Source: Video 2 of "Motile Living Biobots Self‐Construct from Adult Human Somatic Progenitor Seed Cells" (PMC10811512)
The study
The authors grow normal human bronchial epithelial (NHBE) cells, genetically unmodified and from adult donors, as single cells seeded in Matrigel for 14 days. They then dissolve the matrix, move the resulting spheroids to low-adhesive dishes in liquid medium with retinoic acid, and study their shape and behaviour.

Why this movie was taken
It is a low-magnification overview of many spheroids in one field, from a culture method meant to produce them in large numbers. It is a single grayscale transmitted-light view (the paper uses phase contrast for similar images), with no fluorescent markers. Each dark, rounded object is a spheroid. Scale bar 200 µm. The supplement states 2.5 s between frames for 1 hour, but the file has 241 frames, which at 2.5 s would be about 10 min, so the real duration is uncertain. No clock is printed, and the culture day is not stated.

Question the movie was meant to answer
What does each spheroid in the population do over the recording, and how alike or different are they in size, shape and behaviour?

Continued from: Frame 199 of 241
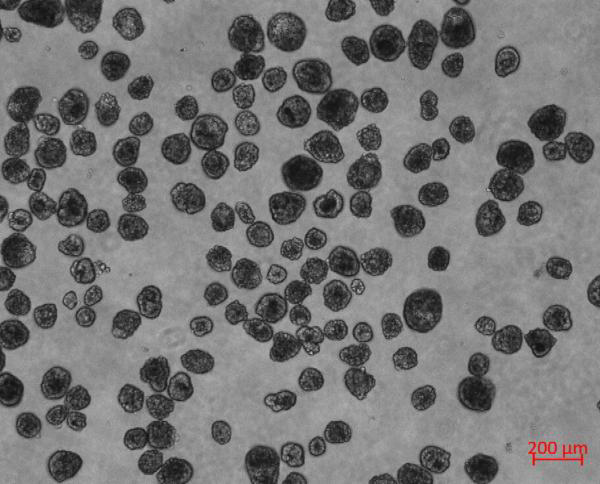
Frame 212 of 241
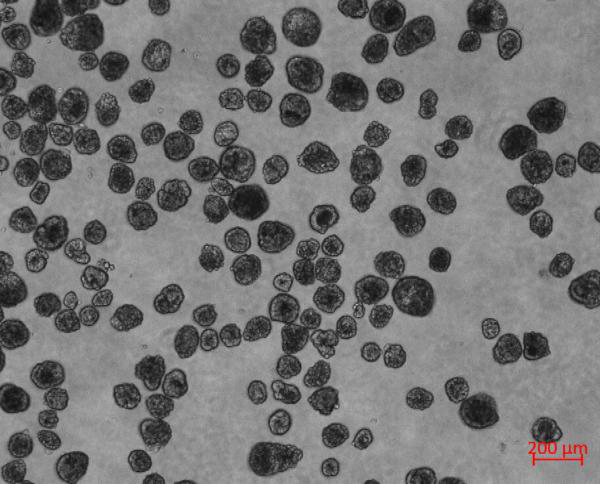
The darkest round spheroid in the centre shows one epithelium's thrust being passed to others. It travels about 250 µm along a clockwise curve, brushes a large triangular neighbour that shifts roughly 100 µm away, and leaves it behind. A small pale oval ahead drifts slowly, then speeds up and swings aside only as the dark body arrives, which favours pushing or local cilia-driven flow over the oval's own swimming.

At lower right, a small spheroid continues counterclockwise around the large one by about another 45°, the sense of its earlier free loops. An oval above them sweeps nearly 500 µm along a clockwise arc. As it brushes the dark polygonal spheroid, that body turns by about 40° but is displaced only some 25 µm, so contact can pass on torque; the neighbours' small shifts exclude a bulk current strong enough to carry the oval.

Turning biases persist: the tailed spheroid swings about 80° counterclockwise and the elongated top one about 40° clockwise. Below centre, an oval pivots counterclockwise and joins a loose row. Its members keep separate outlines, so this is still contact without evident fusion.

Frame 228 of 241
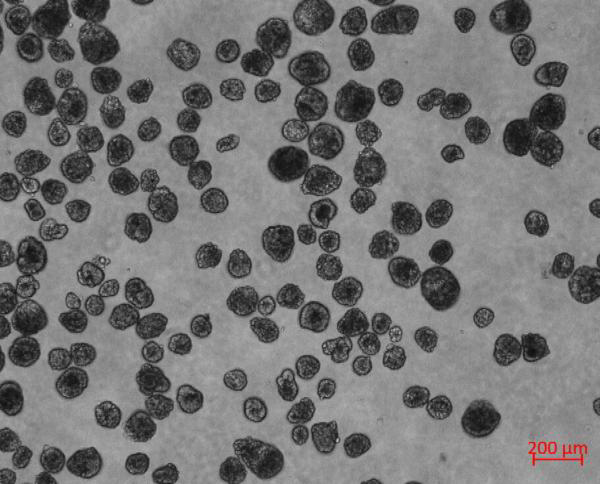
The spheroids keep converting ciliary thrust into curved travel, which rearranges whichever neighbours they reach. The darkest round one in the centre climbs and then bends clockwise along roughly 350 µm. The round body beside it travels about as far ahead of it, with a small pale one alongside. The pointed granular spheroid in their way barely shifts until these bodies close in, then moves about 80 µm aside, which favours pushing or local flow over its own swimming.

Turning biases persist: the tailed spheroid swings about 140° counterclockwise almost in place, and the elongated top one turns some 45° clockwise. Right of centre, an oval swims about 300 µm along a clockwise curve and stops beside the small waisted spheroid.

Contacts remain temporary. The loose row below centre disperses, and the small spheroid circling the large lower-right body drifts off to another neighbour. The dark polygonal spheroid nearby stays fixed, again arguing against bulk current.

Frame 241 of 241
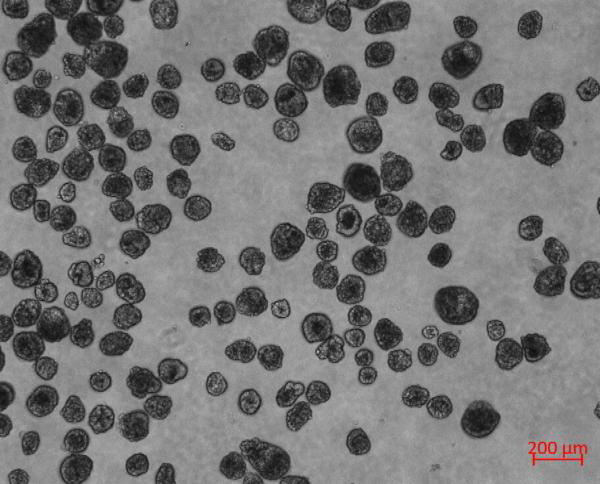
The darkest central spheroid again turns its thrust into a clockwise path, along roughly 370 µm, as expected for off-centre ciliary drive. A bumpy spheroid ahead of it barely shifts until the two meet, then moves about 100 µm aside, which fits pushing or local cilia-driven flow. Smaller spheroids now crowd around the dark-cored one below, with separate outlines. The large body right of centre slides off its small dark companion, so contact is still reversible there.

The tailed spheroid and the elongated top one barely turn now, so their biases include pauses, perhaps from nearby bodies. At the upper right, a dark trio stays fixed while an oval neighbour travels about 270 µm inward; the polygonal spheroid at the lower right also stays put.

Over the movie, spheroids from one culture span immobility, spinning, looping and straighter travel. Differences in ciliary layout are the likely cause, but cilia are unresolved and crowding, local flows and dish contact also contribute.

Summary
Airway cells grow into cohesive epithelial spheroids, some from one cell and others by merging in the matrix (PMC12376695). Removing the matrix probably lets cilia face outward, so dynein-driven beating pushes on the medium. The cilia are unresolved here, but in the study's close-up movie the fastest flicker is confined to a few patches of the rim, as off-centre propulsion would need. Spheroids were already moving by frame 8 and continued through frame 241. Their steps per frame match those of the study's other multi-spheroid movie stated as 2.5 s per frame, so about 10 min is likelier than 1 h.

Some bodies swam fairly straight (frames 58–72), others looped (18–58, 92–139) or turned nearly in place (116–129). One body at lower left circled counterclockwise more than ten times before reaching the edge, and a dark one at lower right turned clockwise about ten times by frame 185. The pear-shaped, later tailed, spheroid kept its shape throughout while alternating between travel, turning and pauses. The joined pair of the first frames and the later elongated top spheroid are also one body. Contacts formed and broke: a cluster below centre dispersed by frame 43, and large partners separated in frames 171–185. Moving bodies displaced neighbours, likely by pushing and ciliary flow (212–241). I saw no clear fusion; in related airway cultures it is reported over many days (PMC9089294), so this recording may be too short. The dark polygonal spheroid was immobile for long stretches but shifted about 200 µm overall in separate episodes, one when a passing oval touched it.

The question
The movie answers this partly. It clearly shows a diverse population: most spheroids are about 60–180 µm across, a few are longer, and they are round, oval, lobed or tailed (frames 1, 58, 116). Behaviour ranges from near-immobility to spinning, loops and straighter travel (72, 102, 129, 199). In a typical interval roughly a fifth to a third shift less than 2 µm per frame, and the population shows no consistent common drift. Individuals can change style, as the pear-shaped one did at frame 58, so these are tendencies rather than fixed classes. Size alone does not predict movement, since large bodies both travel and linger. The movie does not give absolute speeds or causes: timing is uncertain, spheroids leave the field, rolling changes apparent shape, and passive carriage mixes with self-propulsion. In engineered ciliated airway bodies, changing active-cilia coverage and distribution changes how straight they swim (PMC12467051), which makes ciliary layout a plausible cause here.

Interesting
1. Turning sense often persists in one spheroid but differs between spheroids, even adjacent ones. The elongated top one turned clockwise for most of the movie while its small partner spun counterclockwise at least seven times (frames 90–171). Its one clear counterclockwise spell (about 71–88) began and ended as its outline changed, so rolling over may have reversed its apparent handedness. This could reflect a lasting asymmetry in cilia position or beat direction. I am confident of the bias, less of its cause. Test: track in three dimensions, then stain the same bodies for acetylated tubulin and basal-body orientation.

2. Small spheroids circle or trail large ones, but not always because they are carried. One large body turned the same way as the neighbours around it (158–171), which fits transport. Around another, small bodies went opposite ways while it hardly rotated (171–185), and the orbiter of frames 185–212 had already looped in the same sense alone. I think both transport and own swimming occur. Test: map flow with tracer beads, with and without a dynein inhibitor, and place inert beads of similar size nearby.

3. Touching spheroids part repeatedly, while a few pairs turn as units. Exposed apical surfaces or mucus may limit adhesion. I am confident that contacts are reversible, but the mechanism is a guess. Test: stain E-cadherin and mucins at contacts, and immobilise pairs for longer to see whether they fuse.

